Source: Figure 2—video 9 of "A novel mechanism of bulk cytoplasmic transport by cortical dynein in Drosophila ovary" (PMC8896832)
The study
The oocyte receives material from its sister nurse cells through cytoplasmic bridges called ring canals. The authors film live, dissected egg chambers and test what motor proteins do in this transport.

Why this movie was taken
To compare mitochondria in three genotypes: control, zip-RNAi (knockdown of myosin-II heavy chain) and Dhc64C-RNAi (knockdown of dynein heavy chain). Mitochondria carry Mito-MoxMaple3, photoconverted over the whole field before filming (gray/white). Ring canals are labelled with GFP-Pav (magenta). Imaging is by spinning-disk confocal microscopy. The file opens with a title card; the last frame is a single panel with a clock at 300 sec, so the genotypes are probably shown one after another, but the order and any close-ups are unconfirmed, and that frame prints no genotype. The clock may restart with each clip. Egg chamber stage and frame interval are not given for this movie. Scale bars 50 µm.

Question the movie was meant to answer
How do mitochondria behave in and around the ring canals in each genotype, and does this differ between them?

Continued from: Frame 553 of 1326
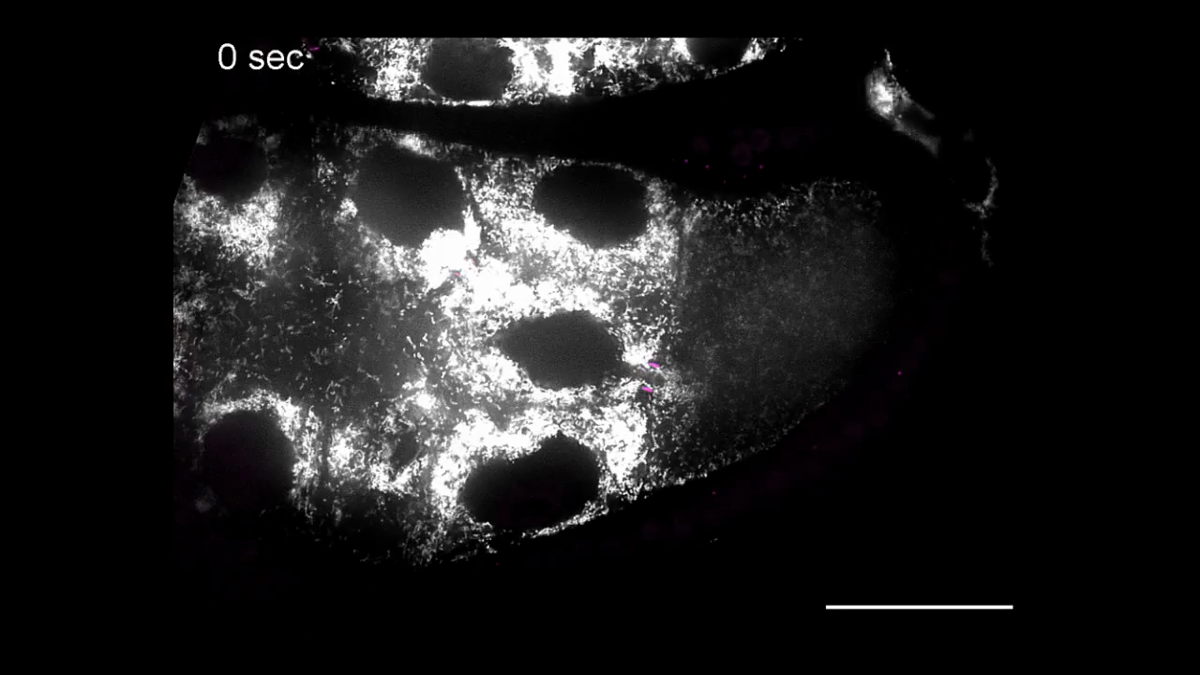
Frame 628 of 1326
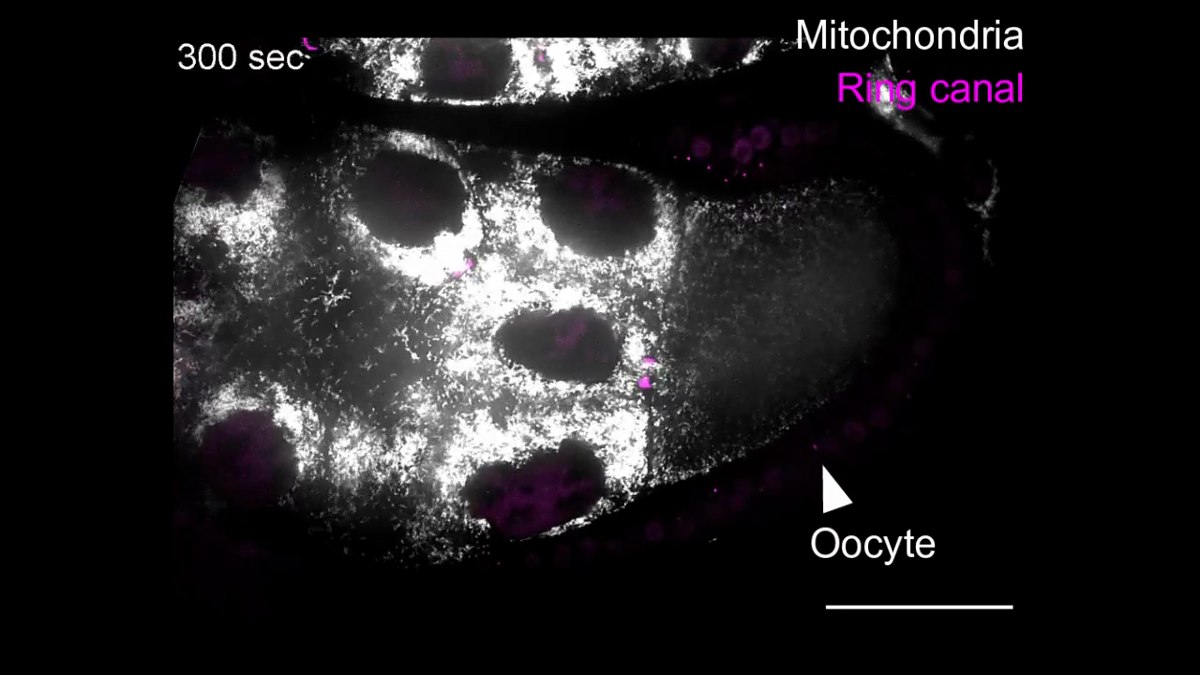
Nurse cells depleted of myosin-II still stir their cytoplasm and send mitochondria into the oocyte. Over 300 sec, mitochondria reshuffle throughout the nurse cells, and a small mitochondria-free pocket, perhaps a nuclear tip, closes or leaves the focal plane by 125 sec. The nuclei also deform: the one beside the oocyte canal starts with a tip pointing at the opening, then rounds up by about 185-245 sec while mitochondria fill the gap. Flow or cytoskeletal pull could have stretched that tip, and this movement makes full myosin-II contractility an unlikely requirement for stirring, provided the knockdown is strong.

Delivery shows as movement rather than accumulation. Mitochondria stay packed at the nurse cell mouth, and faint ones just inside the oocyte drift away from the canal at roughly 30-40 nm/s, spreading over several micrometres. No obvious build-up follows at this magnification, and neither compartment visibly changes volume. Both canals persist; the oocyte canal's edges end slightly closer, about 6 µm, which could be tilt.

GFP-Pav rises at the canals together with haze in nuclei and follicle cells, so display rescaling again seems likelier than recruitment.

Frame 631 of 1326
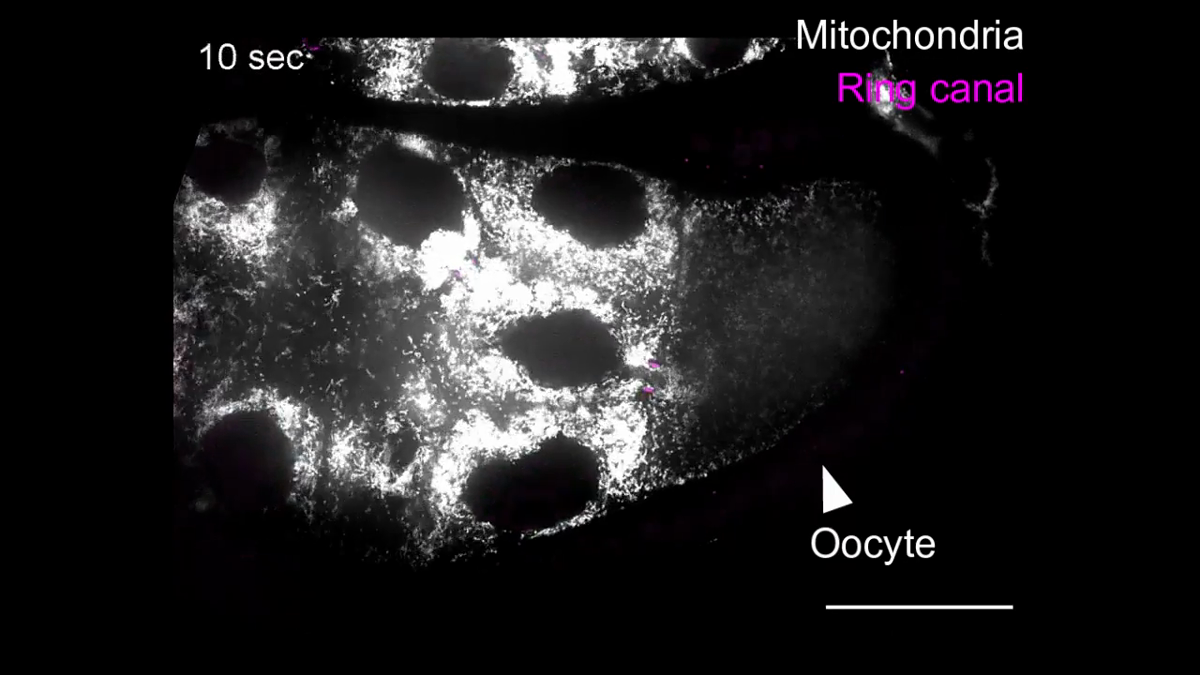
The zip-RNAi recording has restarted at 10 sec, so the pointed nucleus and the mitochondria-free pocket have not re-formed; this is the earlier state of the same nurse cells. Read in true order, the cells keep dense mitochondrial clouds on both sides of the inner ring canal. The one beneath the adjoining nucleus stays packed to 300 sec, while the one on the oocyte-ward side loosens only modestly close to the canal. Mitochondria there show no steady drift toward the oocyte, so local mixing or a focal shift explains this at least as well as onward passage.

GFP-Pav edges end closer together at the inner canal as well as the oocyte canal, so tilt or focus probably explains the narrowing better than constriction. Myosin-II-depleted cells clearly stir and carry mitochondria into the oocyte at its own canal, but traffic through this nurse cell-nurse cell canal is not resolved.

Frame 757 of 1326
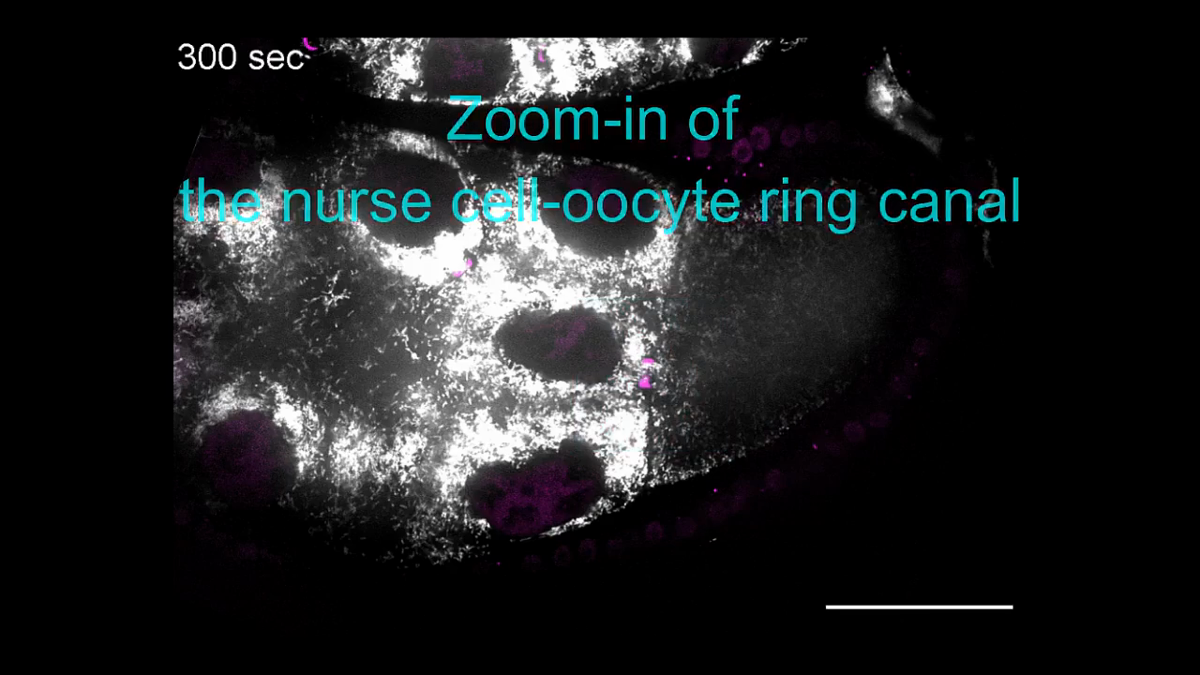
Nurse cells depleted of myosin-II keep rearranging their contents through the replayed five minutes, gradually rather than in one contraction. The cloud on the oocyte-ward side of the inner ring canal stays dense at 115 and 220 sec and is only somewhat looser at 300 sec, while the cloud beneath the adjoining nucleus stays compact. This looks like slow local mixing of a standing crowd rather than a steady outflow, and the upper nucleus's larger outline at the end warns of some focal drift.

The nucleus beside the oocyte canal still points toward the opening at 115 sec but is blunt by 220 sec, with mitochondria filling the gap. Perhaps a local pull or flow relaxed, so forces there probably do not depend on full myosin-II activity. The lowest nucleus also becomes more lobed.

Mitochondria inside the oocyte drift away from its canal throughout, although too few collect to show as a clear gain at this scale. The recording is now held at 300 sec before a close-up of the nurse cell-oocyte canal, the more direct test.

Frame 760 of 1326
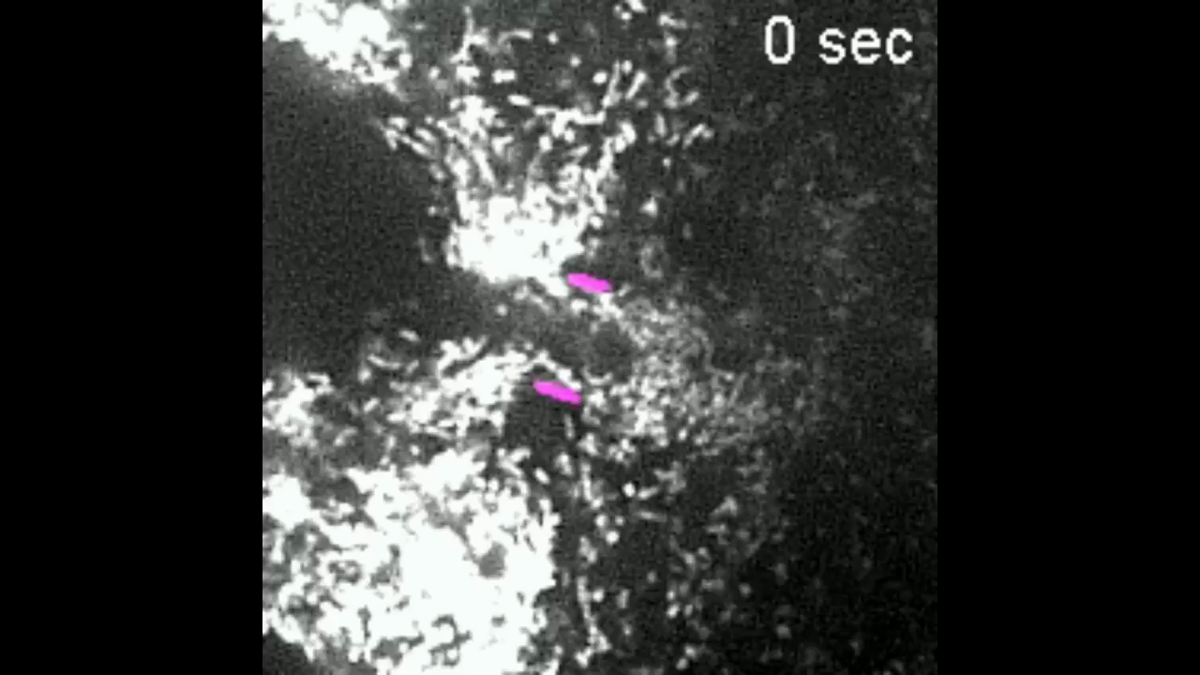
The zip-RNAi nurse cell has a mitochondrial fan just inside the oocyte, much like the control's, so depleting myosin-II has probably not blocked entry. The fan starts at the ring canal and reaches roughly 10 µm or more into sparsely filled oocyte cytoplasm, with other mitochondria along the adjacent cortex. It is already present at 0 sec, too faint to resolve well in the wide view, and fits the drift away from the canal seen there. Part of it could still record delivery before filming, or docking at the cortex.

The nurse cell nucleus tapers toward the opening, and a dim, mitochondria-poor tongue continues from it to the canal. Mitochondria lie mainly along its flanks, some just inside the GFP-Pav edges. The nucleus or nearby dense cytoplasm may partly obstruct the route, while flow toward the oocyte could be drawing it out.

The clock has restarted, so this close-up has not yet moved; the test is whether this fan is replenished or spreads.

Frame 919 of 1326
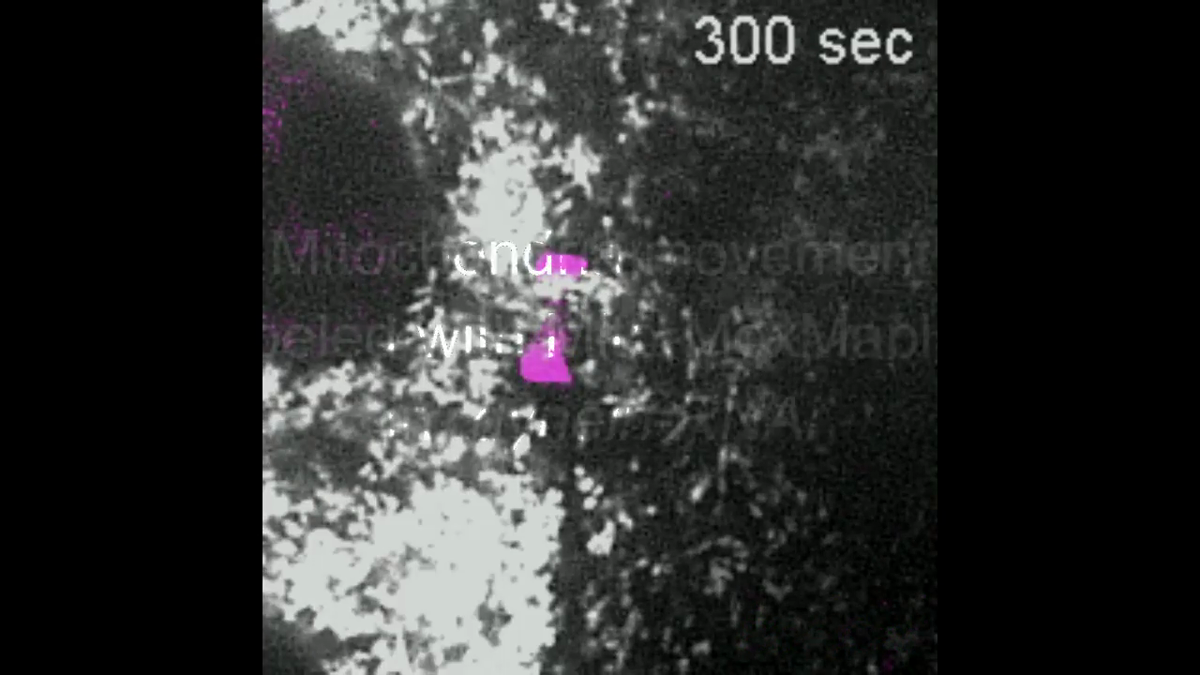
Myosin-II-depleted nurse cells still carry mitochondria through the ring canal into the oocyte. Over 5 sec steps, mitochondria in the lumen move oocyte-ward at roughly 60-90 nm/s, and those in the fan continue outward at about 35-45 nm/s to some 8 µm from the canal, in both halves of the recording. The nurse cell cytoplasm farther from the canal shows almost no net direction. In clock order, the fan touching the canal at 0-10 sec is looser by 65 sec and sparse near the opening by about 125-155 sec, then partly refills by 215-245 sec, while a faint patch lies roughly 10 µm into the oocyte at 280 sec. Mitochondria are thus being carried inward and supplied unevenly. Just past the canal they move more slowly than in the control, but one chamber of each, probably at different ages, cannot say why.

The mitochondria-poor tongue persists in the lumen to 145 sec, without stopping this flow. By 200 sec the nucleus has rounded away from the canal, and mitochondria occupy the lumen, some aligned along its axis. Withdrawal of the nucleus may have cleared the route. However, GFP-Pav now partly bridges the opening, suggesting that the focal plane has shifted toward the rim, so some of this filling may be apparent.

Full myosin-II activity therefore seems unnecessary for this traffic, if the knockdown is strong. The dynein-RNAi title is fading in, beginning the dynein test.

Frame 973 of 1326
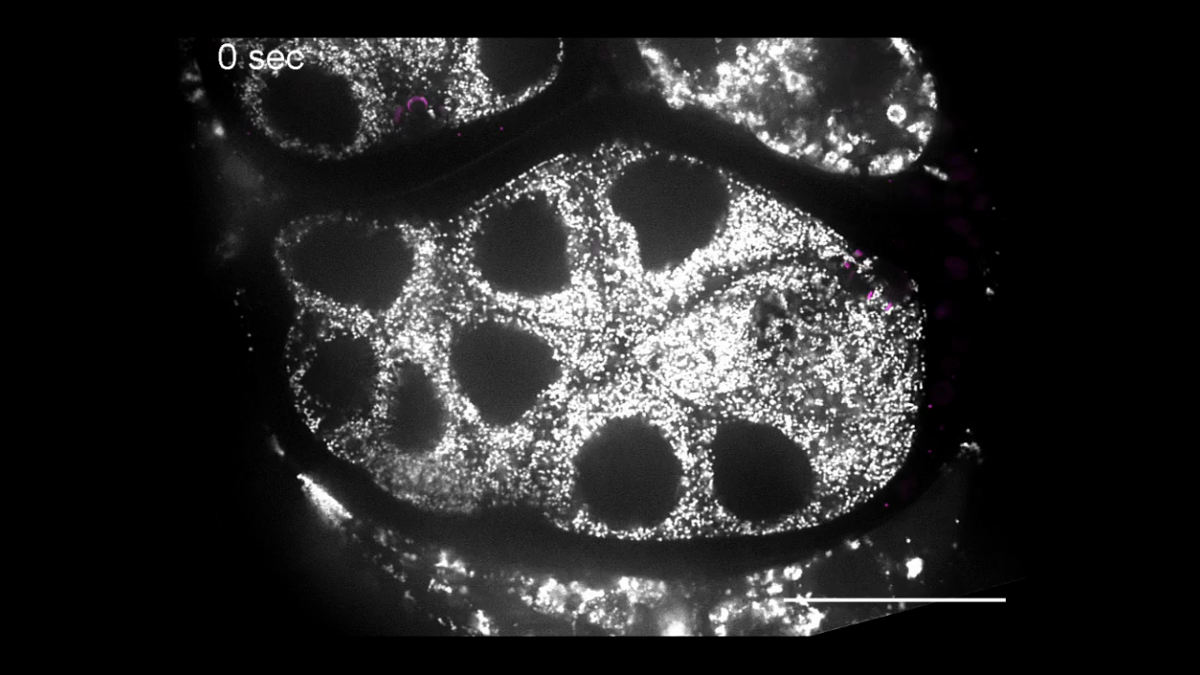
The dynein-depleted cyst has stocked its nurse cells but seems to have failed to grow a large oocyte. At least eight large nuclei, most about 20-27 µm across, sit in cytoplasm filled with mitochondria, and no sparsely filled compartment like the control or zip-RNAi oocyte occupies the posterior. The broad posterior region is as mitochondria-rich as the rest, so it is probably nurse cell.

GFP-Pav marks two closely spaced pairs of edges at one posterior corner, roughly 4 and 5 µm apart, beside a dim pocket about 10 µm wide. That pocket may be a very small oocyte, as expected if dynein is needed to supply it. It could also be an oblique cut, with the oocyte out of plane.

Mitochondria look punctate and fairly evenly spread, with a denser patch posteriorly, suggesting they reach the cytoplasm without dynein. The clock reads 0 sec, so a stall is not shown, and a small oocyte would reflect longer-term failure of supply or specification.

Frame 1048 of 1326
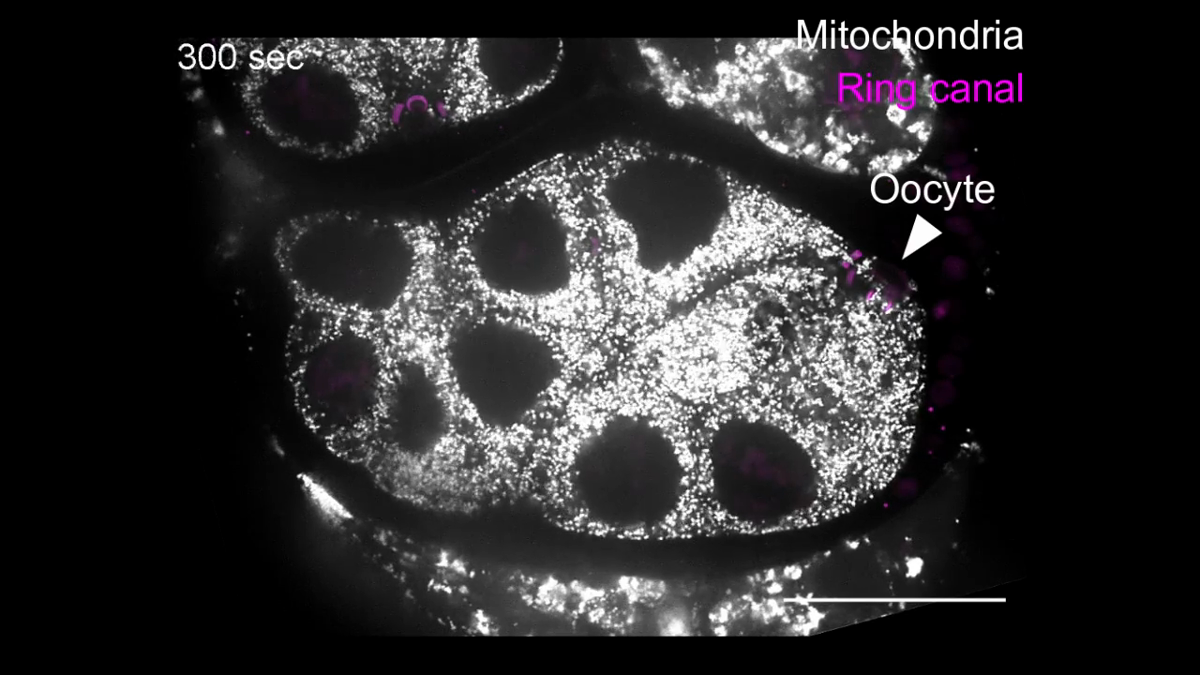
Transport has nearly stalled in the dynein-depleted cyst. Over 300 sec the nurse cell nuclei keep almost the same outlines, and the dense posterior mitochondrial patch stays in place, with little more than local jostling and a slight change in a small mitochondria-poor pocket. Control and zip-RNAi nurse cells reshuffled mitochondria and deformed nuclei over the same time. Dynein therefore appears to be needed for the bulk stirring as well as for passage, as expected if it moves microtubules or cargo that drag cytoplasm along.

The label confirms that the small posterior pocket is the oocyte, so earlier growth probably failed. Small mitochondrial clumps remain at both ring canals without spreading into a fan, despite plentiful mitochondria in the nurse cells. Since the canals are narrower and the oocyte tiny, abnormal development could also limit flow.

GFP-Pav haze emerges in the oocyte as well as in nurse cell and follicle nuclei, consistent with display rescaling. The oocyte haze may be its nucleus, leaving little cytoplasm for mitochondria.

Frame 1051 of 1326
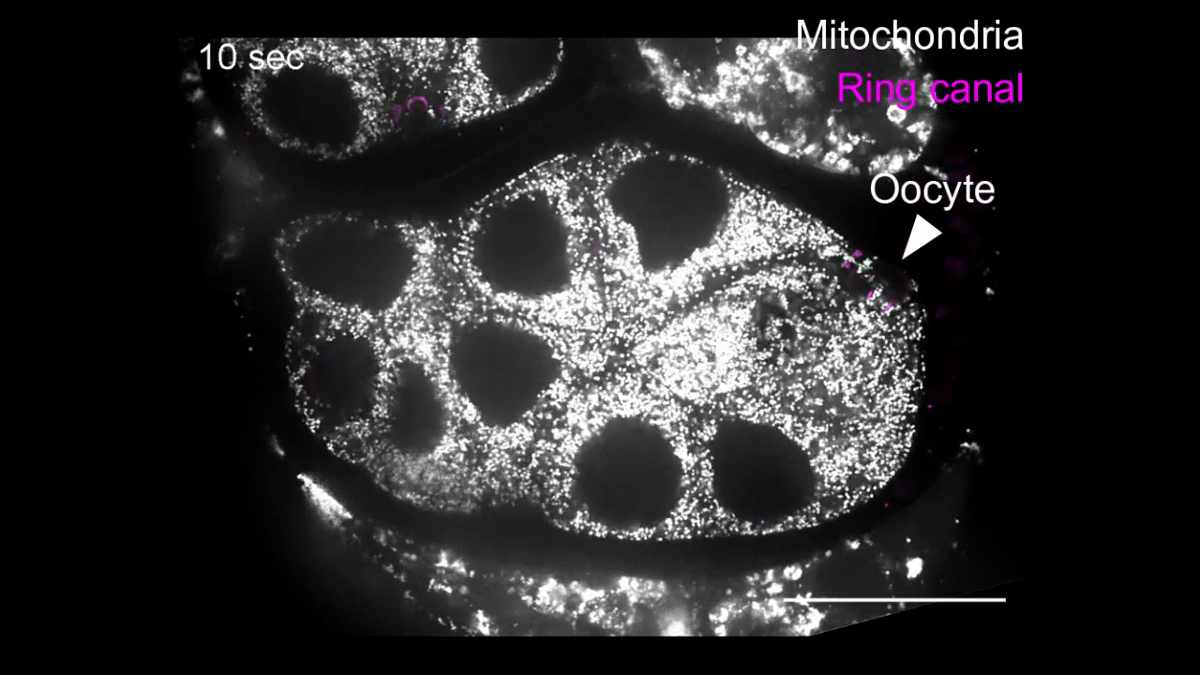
The dynein-depleted recording has restarted at 10 sec, so this is the same cyst earlier, not a new response. Read in true order, its nurse cells hold their organisation for nearly five minutes: the nuclei keep almost identical outlines, the mitochondria-poor seams that probably mark nurse cell borders stay put, and the dense posterior patch neither disperses nor travels. Stirring cytoplasm should blur such a patch, so its persistence supports the near-stall, unless these mitochondria are tethered there.

The cytoplasm is not frozen. Mitochondria differ in fine arrangement between the two times, and an irregular mitochondria-poor pocket beside the patch, distinct at 10 sec, is partly filled by 300 sec. Diffusion, kinesin or residual dynein could produce such short-range mixing, as could slight focal drift.

The small clumps at the oocyte's ring canals are already present at 10 sec and later gain no fan, so they need not reflect recent delivery.

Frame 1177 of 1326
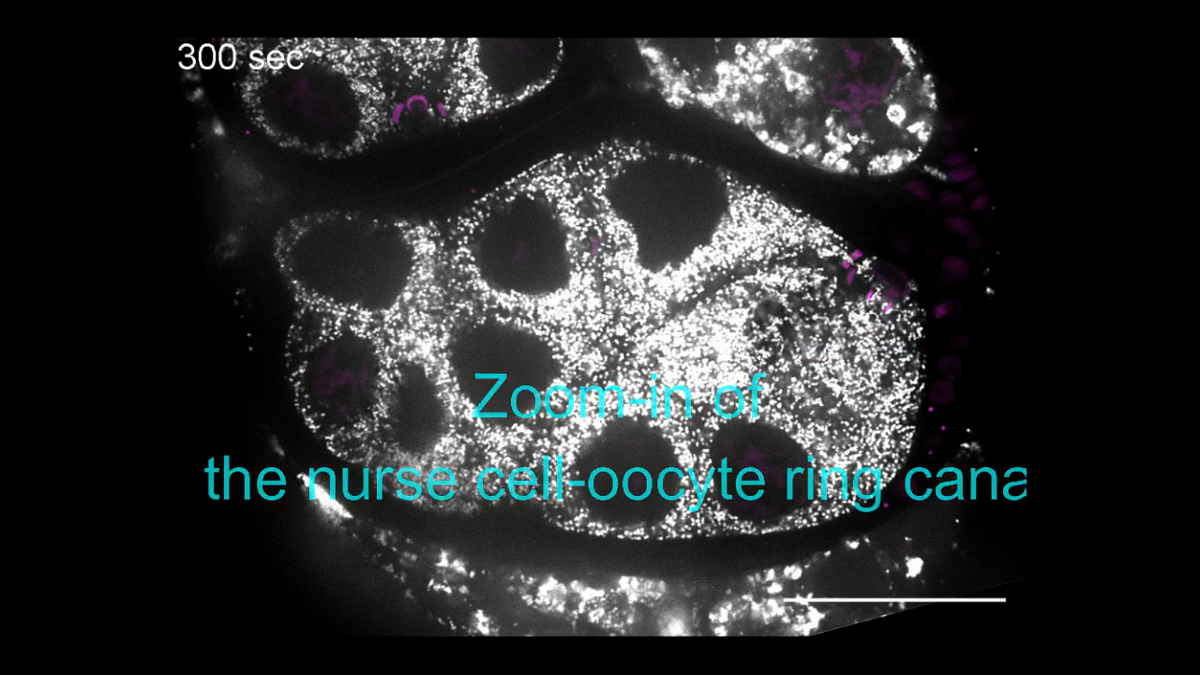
The dynein-depleted nurse cells stay nearly still throughout the replayed five minutes, so the near-stall is sustained rather than a pause. At 115, 220 and 300 sec the nuclei keep their outlines, the nurse cell seams stay put and the dense posterior patch neither spreads nor shifts. Such constancy also argues against much focal drift. The mitochondria-poor pocket beside the patch only reshapes in place, as local jostling would do.

Myosin-II was not targeted here, yet it does not visibly move this cytoplasm, and nothing indents the nuclei as in the other two genotypes. Dynein therefore probably supplies, directly or through moving microtubules, the forces behind both stirring and nuclear deformation, although abnormal development could contribute.

At the oocyte's two ring canals, mitochondrial clumps persist without a spreading fan. The oocyte's GFP-Pav haze resolves into an oval body, which fits a nucleus filling much of the tiny cell. The clock is now held at 300 sec before a close-up of this canal region.

